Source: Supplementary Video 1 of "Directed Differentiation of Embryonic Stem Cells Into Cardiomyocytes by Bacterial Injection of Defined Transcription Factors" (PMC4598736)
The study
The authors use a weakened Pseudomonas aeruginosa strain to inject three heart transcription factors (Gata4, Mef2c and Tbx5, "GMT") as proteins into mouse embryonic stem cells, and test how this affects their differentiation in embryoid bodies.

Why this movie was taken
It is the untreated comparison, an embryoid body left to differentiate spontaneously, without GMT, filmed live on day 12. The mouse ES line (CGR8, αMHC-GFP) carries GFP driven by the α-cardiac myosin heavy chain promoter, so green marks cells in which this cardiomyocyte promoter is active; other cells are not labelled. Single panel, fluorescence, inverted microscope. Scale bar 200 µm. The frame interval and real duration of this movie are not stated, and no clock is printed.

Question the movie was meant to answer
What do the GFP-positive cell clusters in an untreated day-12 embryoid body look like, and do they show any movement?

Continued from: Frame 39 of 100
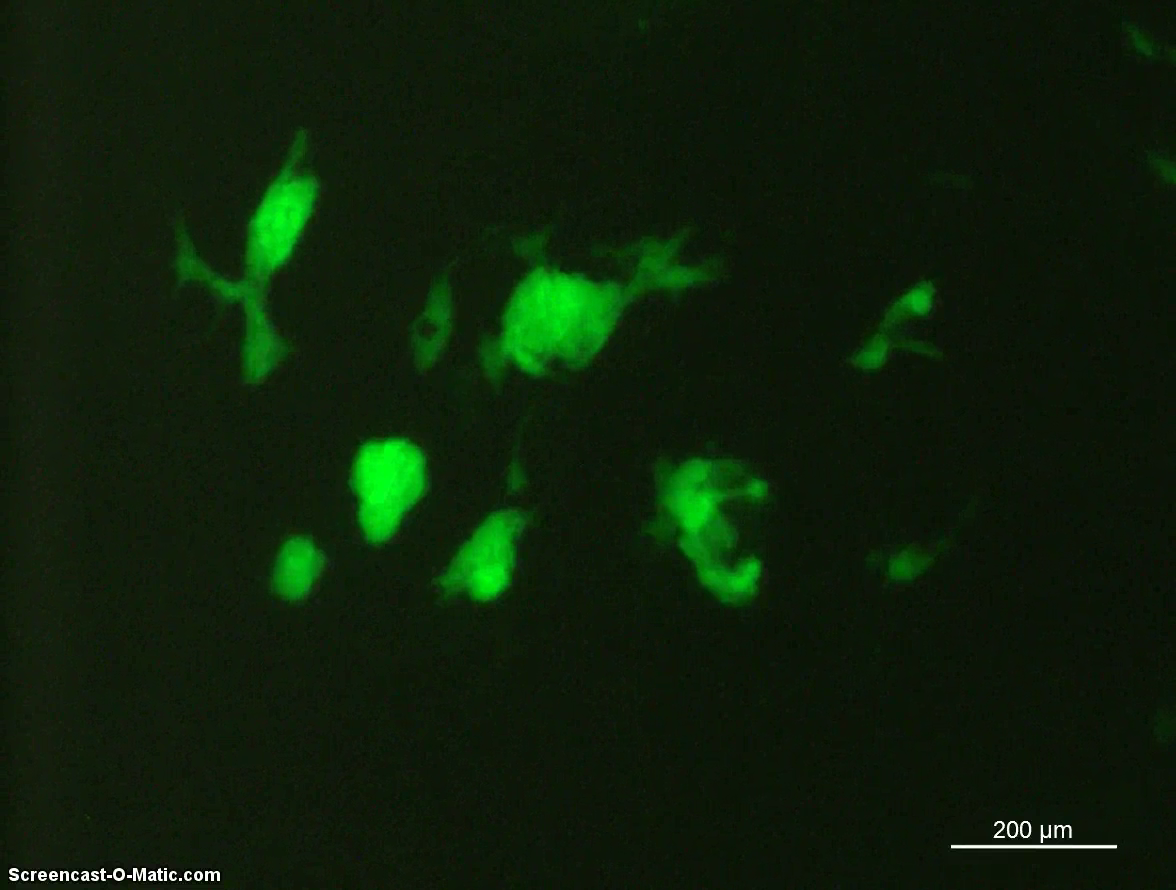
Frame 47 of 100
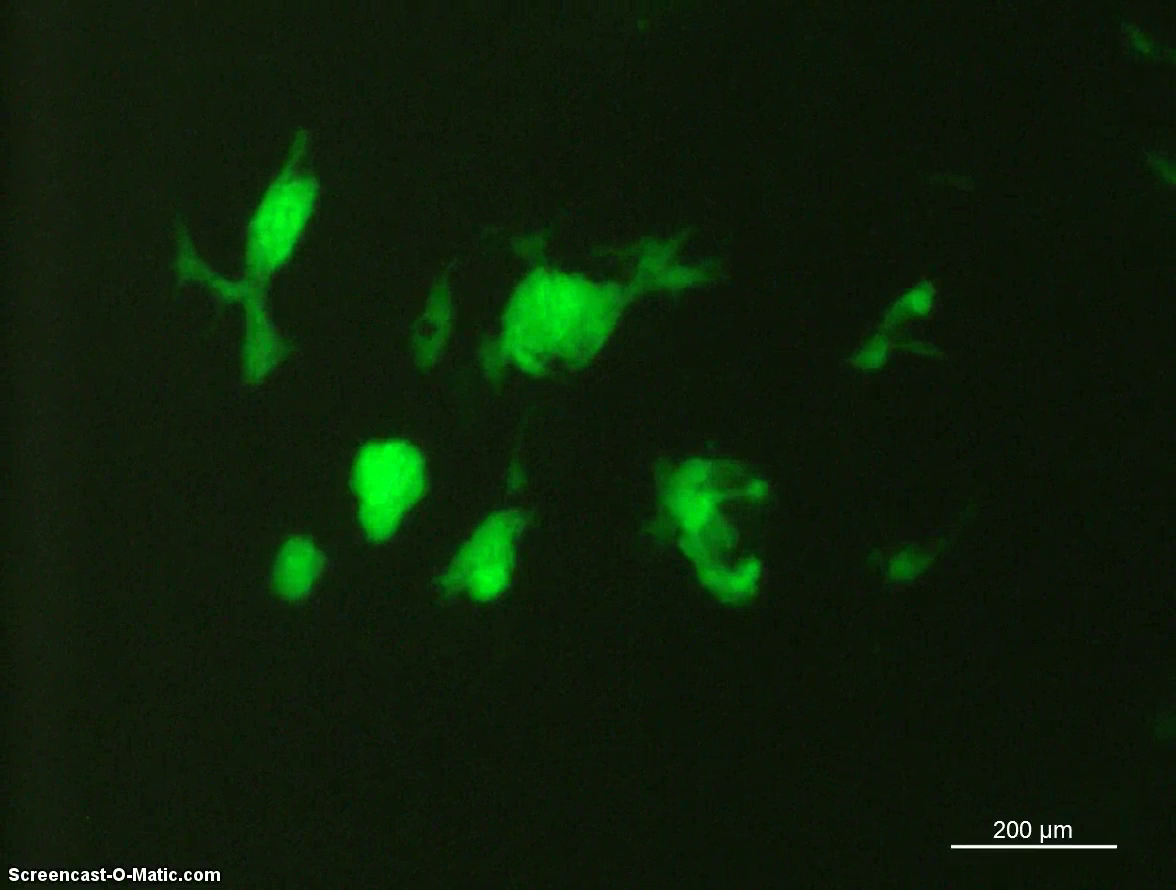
The larger of the two compact masses below the spindle-shaped cell contracts at frame 47, ending the pause. Its upper and lower margins both draw in by a little over 1 µm, and its area falls by about 3.5%. Unlike the large cluster, which mostly slid to one side, this mass shortens from both ends, as expected of an island with no obvious αMHC-GFP-positive arms tethering it to one neighbour.

The large cluster is still at rest, and this mass did not move when the large cluster beat at frame 13. The two therefore don't share every beat, and the compact mass probably has a pacemaking source of its own or an unreliable connection to one. The smaller compact mass, the forked group and the hook-shaped cluster also stay still.

The fine process above the small tapered cell neither extends nor retracts, in keeping with a short recording in which cell crawling is too slow to see.

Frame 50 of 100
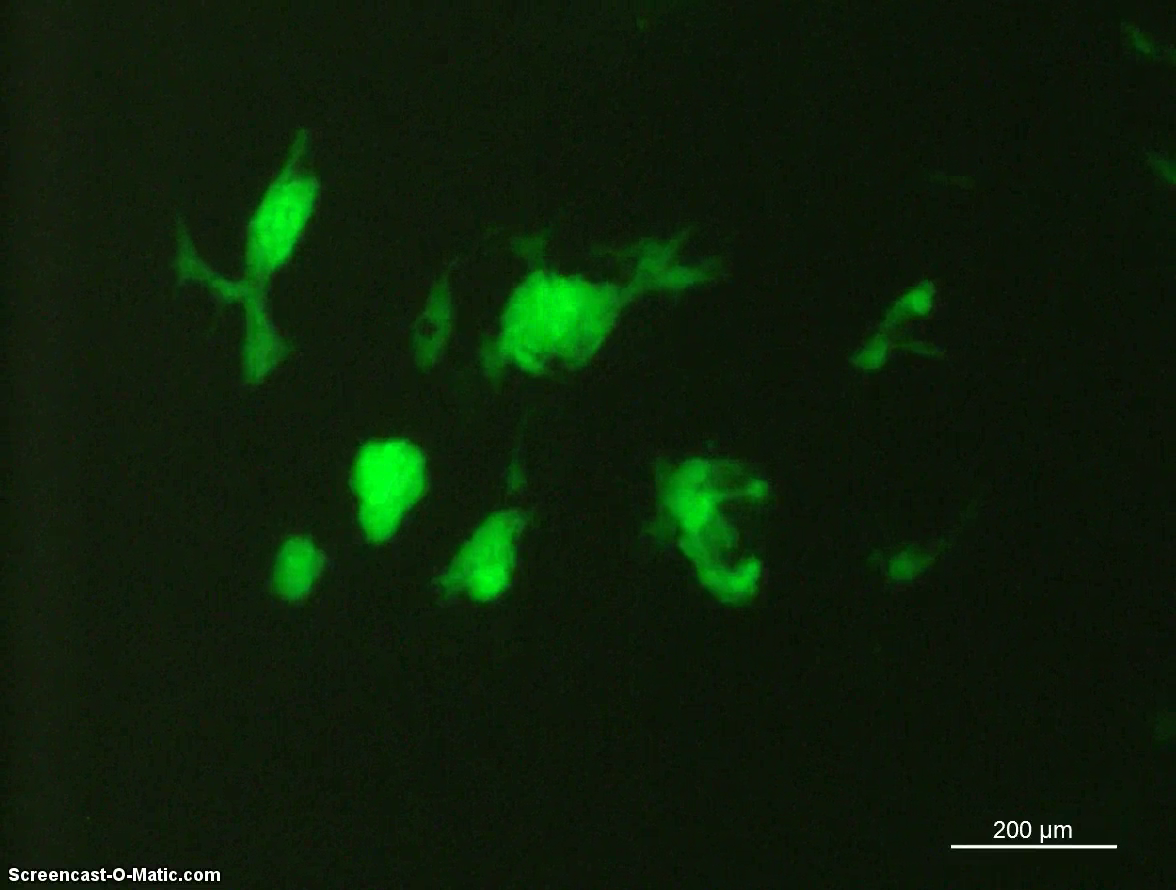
The large cardiac cluster beats for a second time at frame 50, just as the compact mass starts to relax. Its upper margin draws in by almost 4 µm and its margin on the arm side by nearly 3 µm, its area falls by about 4%, and the root of the branched arm is pulled along. The movement has the same pattern as at frame 13, with the mass again sliding toward the spindle-shaped cell. A repeat in the same place and direction is strong evidence for sarcomere-driven contraction.

The arm tips hold still, so the arms are stretched at their roots and anchored beyond. The small cell on top of the cluster may be tugged slightly at its base.

The compact mass contracted from frame 47, about three frames ahead of the large cluster. It could have triggered it through unlabelled cells, but the large cluster's first beat had no such forerunner, so a chance overlap of two slow rhythms is equally possible. About 37 frames separate the large cluster's beats.

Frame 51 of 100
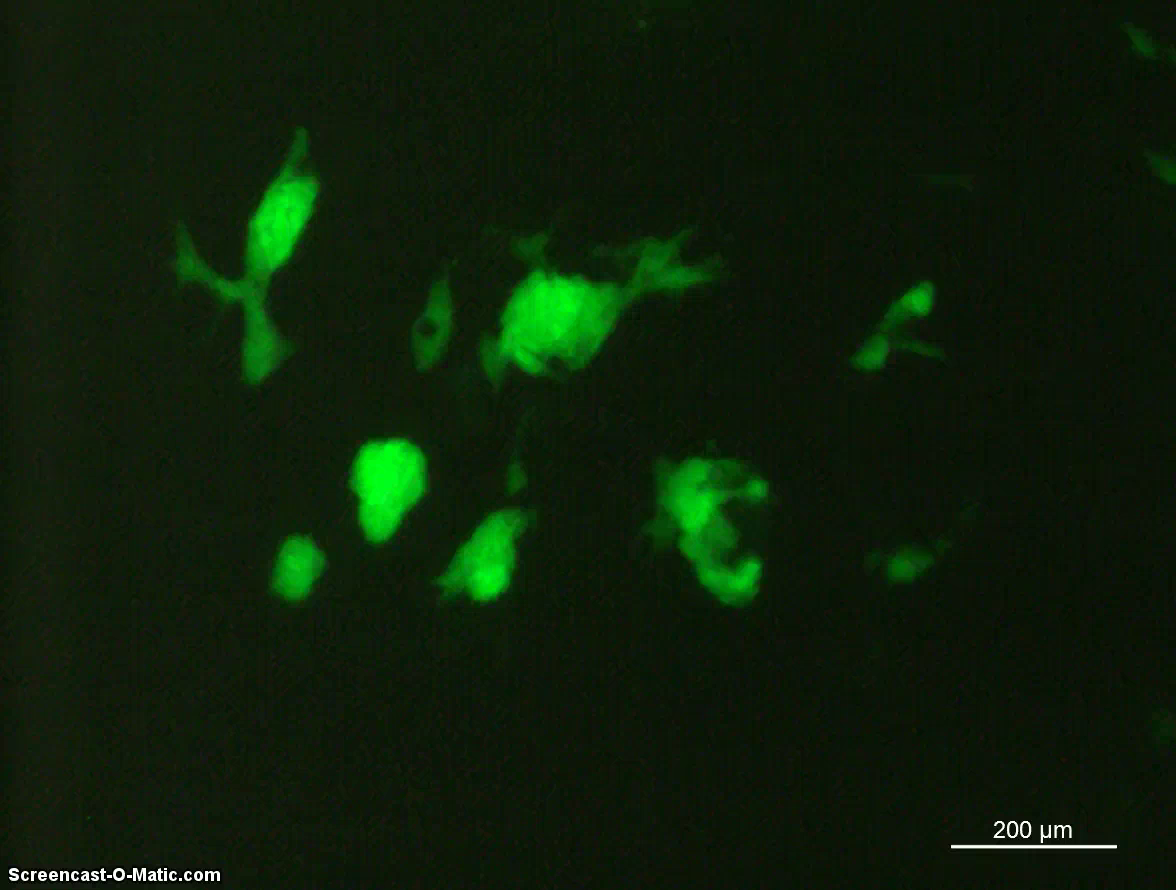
The large cardiac cluster holds its contraction through frame 51. Its upper margin and its side toward the branched arm stay drawn in at about the same distance as in frame 50, so the cells are near the peak of shortening. The arm root remains pulled while the arm tips stay put. The compact mass continues its relaxation, and the hook-shaped cluster is still at rest.

A faint, field-wide loss of detail occurs in this frame, thinning the processes of several distant cells whose bodies don't move, so it isn't retraction. The large cluster's shift began before that change and is confined to this island, so the two should not be confused.

Sustained shortening over at least two frames before release fits a cardiomyocyte twitch, although its true duration is unknown without the frame interval.

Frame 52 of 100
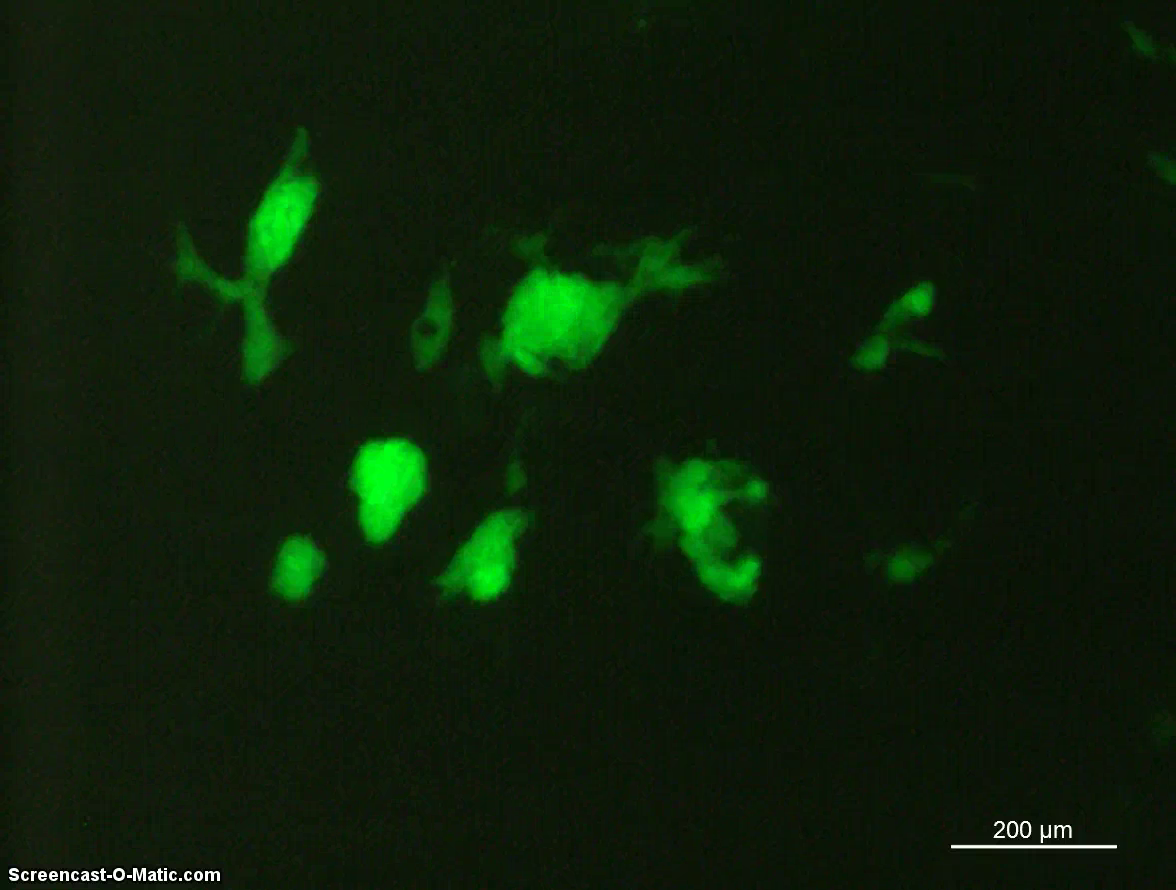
The large cardiac cluster relaxes at frame 52, and the hook-shaped cluster contracts in the same frame. The large cluster's upper margin springs back by about 2.5 µm, leaving a small remainder, and the arm root returns to its place, which completes a second beat. In the hook, the lower edge moves inward by about 3 µm and the inner rim of its tip by over 2 µm, a stronger shortening than its first.

As before, the hook starts about two frames after the large cluster. The same order and lag in two beats makes conduction from one to the other, or from a shared unlabelled source, more plausible, although two islands with similar slow rates could still coincide. No αMHC-positive bridge joins them, so any path would run through cells that this channel cannot show.

The forked group and spindle-shaped cell again stay still, so the activity reaches only some islands.

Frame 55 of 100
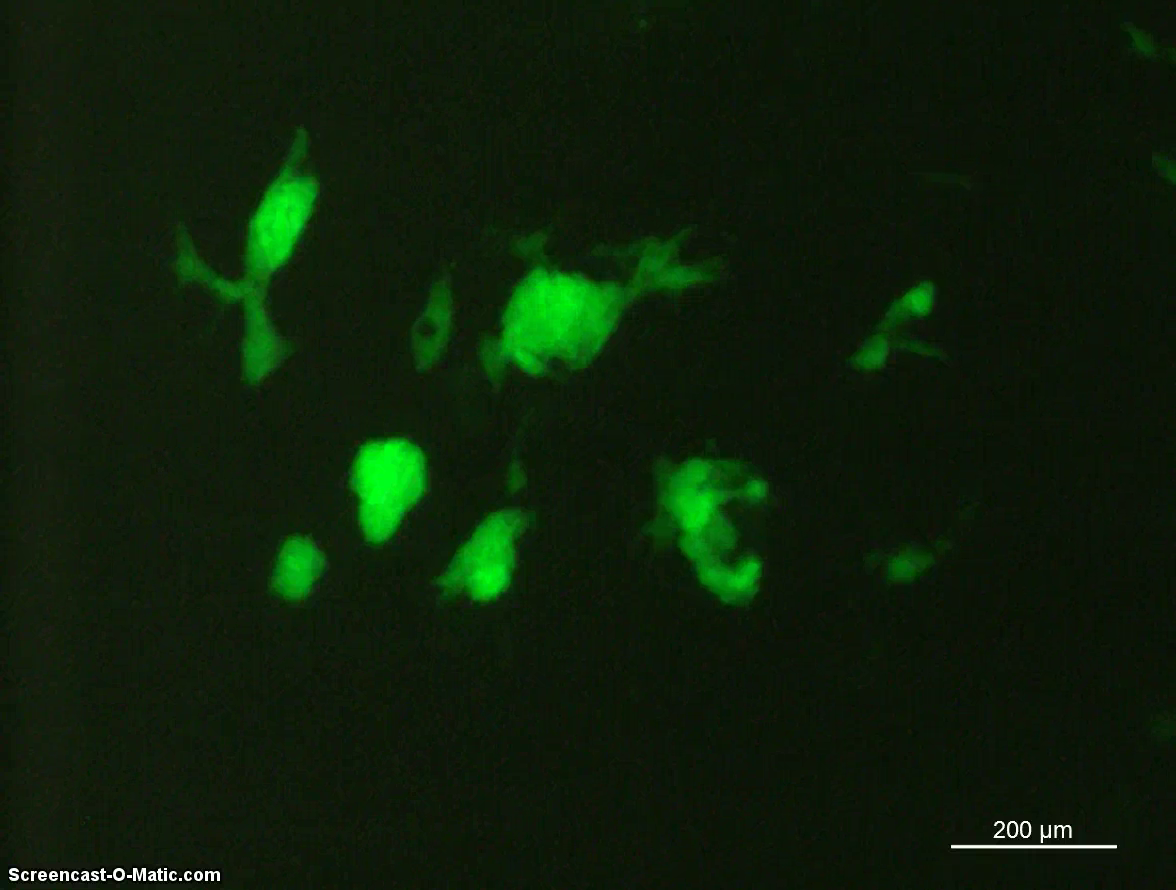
The hook-shaped cluster holds its contraction to frame 54 and relaxes most of the way at frame 55, its lower edge moving back out as the inner rim follows more slowly. The large cluster finishes settling to its resting outline, and the compact mass is already relaxed. The round of beats thus passed from the compact mass to the large cluster and then to the hook.

The lower dim cell at the field's edge is now pulled outward too. Its inner tip has begun to withdraw by about frame 52 and at frame 55 sits some 5 µm back, as it did near frames 28–29. A second withdrawal in the same direction makes rhythmic pulling likelier than flicker, either by its own shortening or by contracting cells outside the view.

This time the edge cell moves soon after the large cluster, whereas its first movement came well after that cluster's beat. Their timing is therefore not fixed, which fits separate pacemakers or an unreliable connection.

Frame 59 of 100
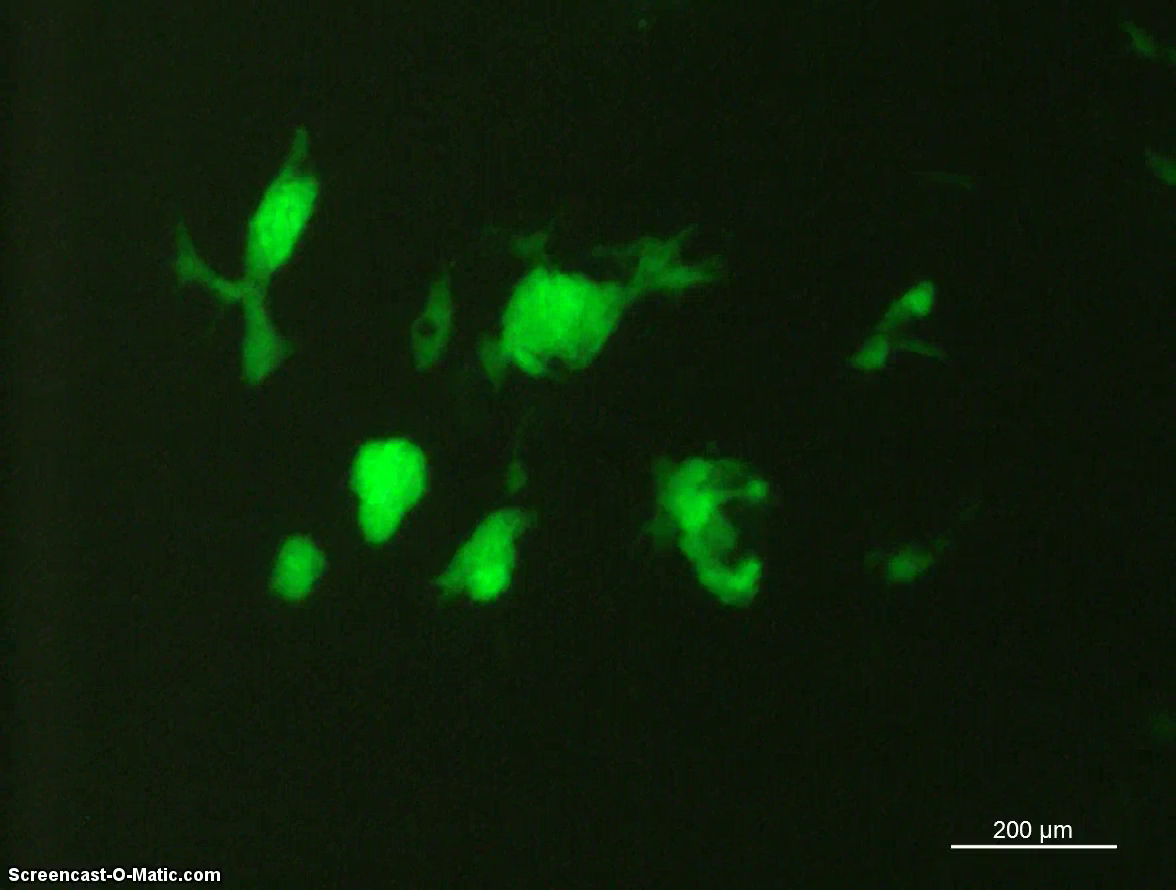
The edge cell relaxes, completing its second out-and-back movement. At frame 57 the inner tip of the lower dim cell at the field's edge springs back inward by about 6 µm and stays there, so its inward reach is a return from a pull and not cell crawling. The upper edge cell makes no clear matching move.

The hook-shaped cluster loses the last of its shortening by frame 57, and every central island is again at rest at frame 59. Three central islands and the edge cell have now moved and recovered within about a dozen frames, each on its own schedule.

That staggered pattern isn't what one well-coupled sheet of cardiomyocytes would give, since gap junctions should bring all parts together almost at once. It fits small islands with slow pacemakers of their own, or weak links through the unlabelled cells between them.

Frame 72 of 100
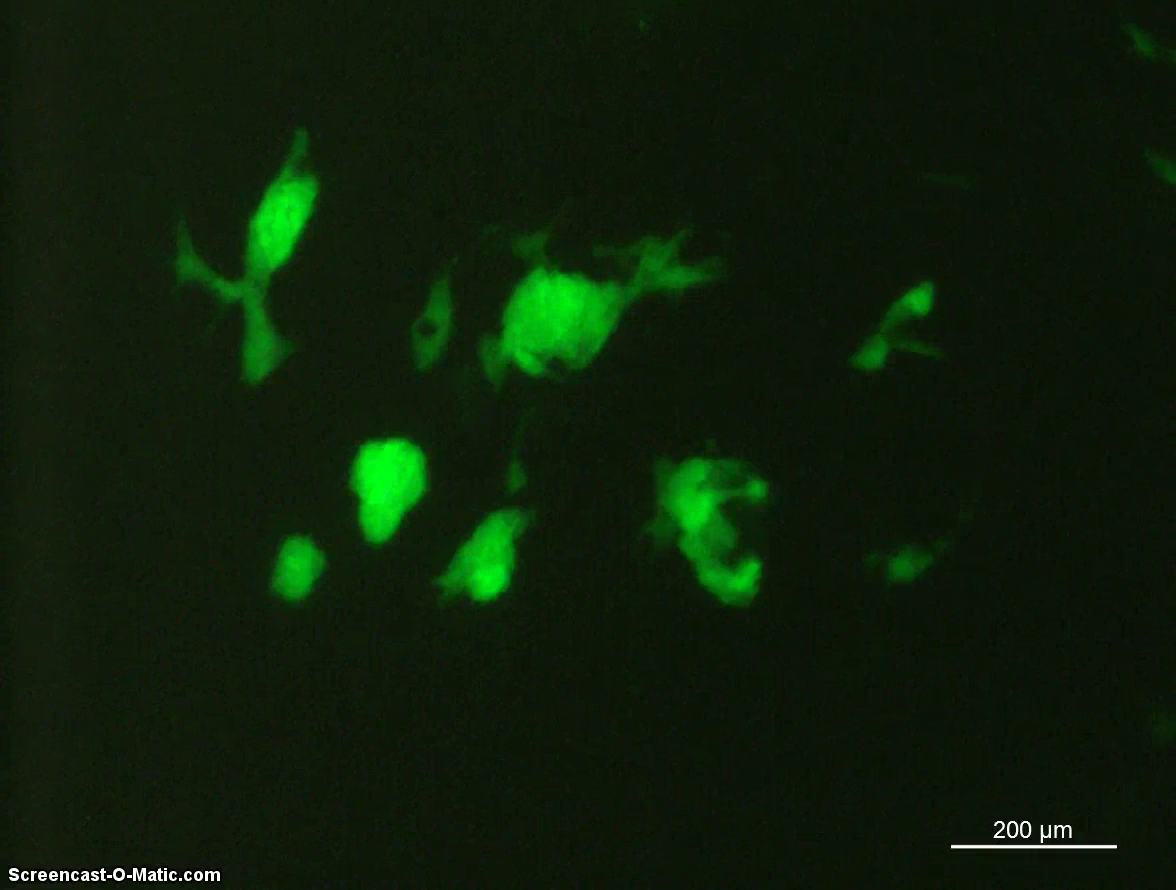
The cardiac islands all rest through this stretch, with no contraction in the large cluster, the hook-shaped cluster, the compact masses or the edge cell. Each of the islands that beat earlier keeps its resting outline, and the branched arm's root stays where relaxation left it. The pause resembles the one before frame 47, so visible force here comes in brief bouts separated by longer silence.

Slow, infrequent beating can come from immature pacemaking, with the membrane taking a long time to reach threshold, or from unlabelled neighbours that draw current away from small islands. The reporter distinguishes neither.

The forked group, the smaller compact masses and the small branched group have yet to move at all, although they carry the same αMHC-GFP signal. Promoter activity therefore marks cardiac identity better than it predicts visible beating.

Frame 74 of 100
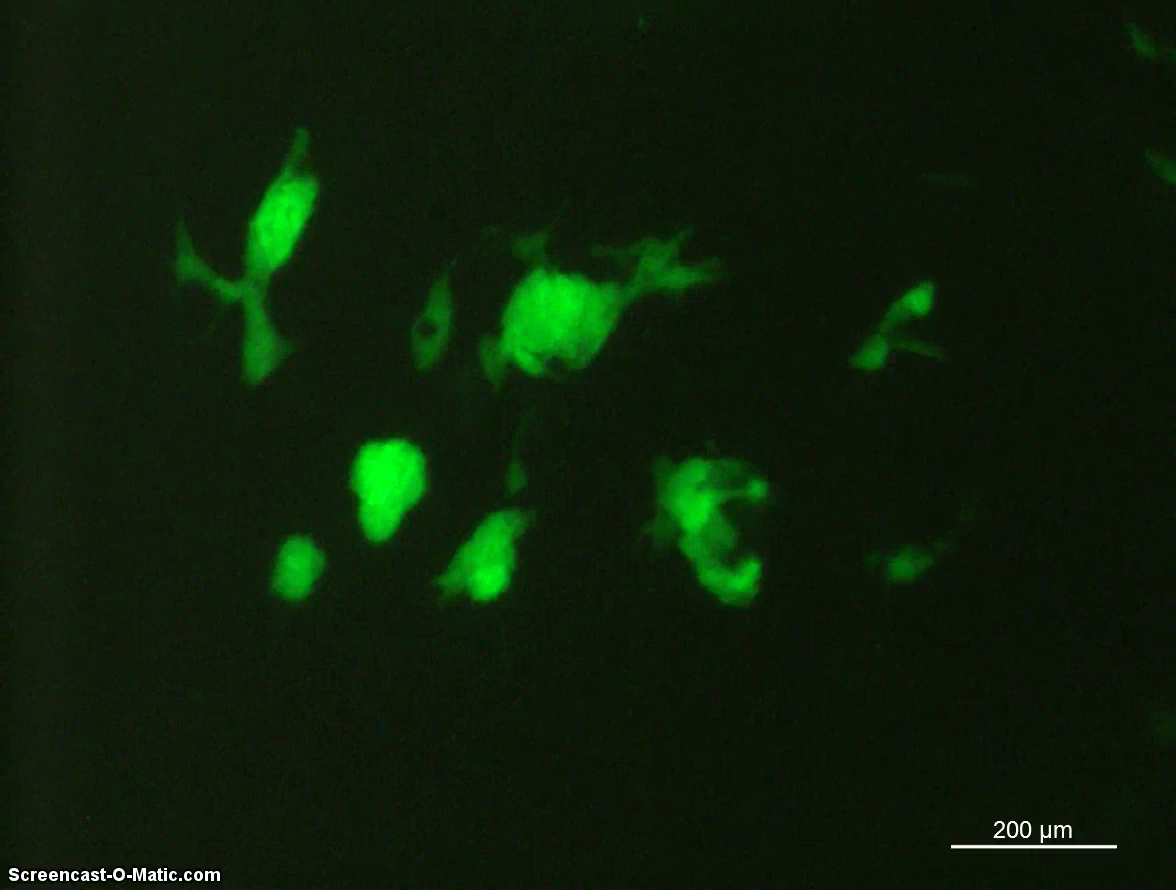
The compact mass and the large cluster both begin to contract at frame 74, ending the pause. The compact mass's upper margin draws in by nearly 1 µm, most of the way to the shortening seen in its earlier beat. The large cluster has only started, with its upper and arm-side margins in by under 1 µm and the arm root just beginning to shift.

In the previous round the compact mass led the large cluster by about three frames; now the two start within the same frame. A fixed conduction path would be expected to keep a fixed lag, so either the link between them varies or each has its own pacemaker and they have drifted into step. The large cluster's earlier interval was about 37 frames and this one is about 24, so its rhythm is irregular.

The hook-shaped cluster, the forked group and the spindle-shaped cell remain at rest.

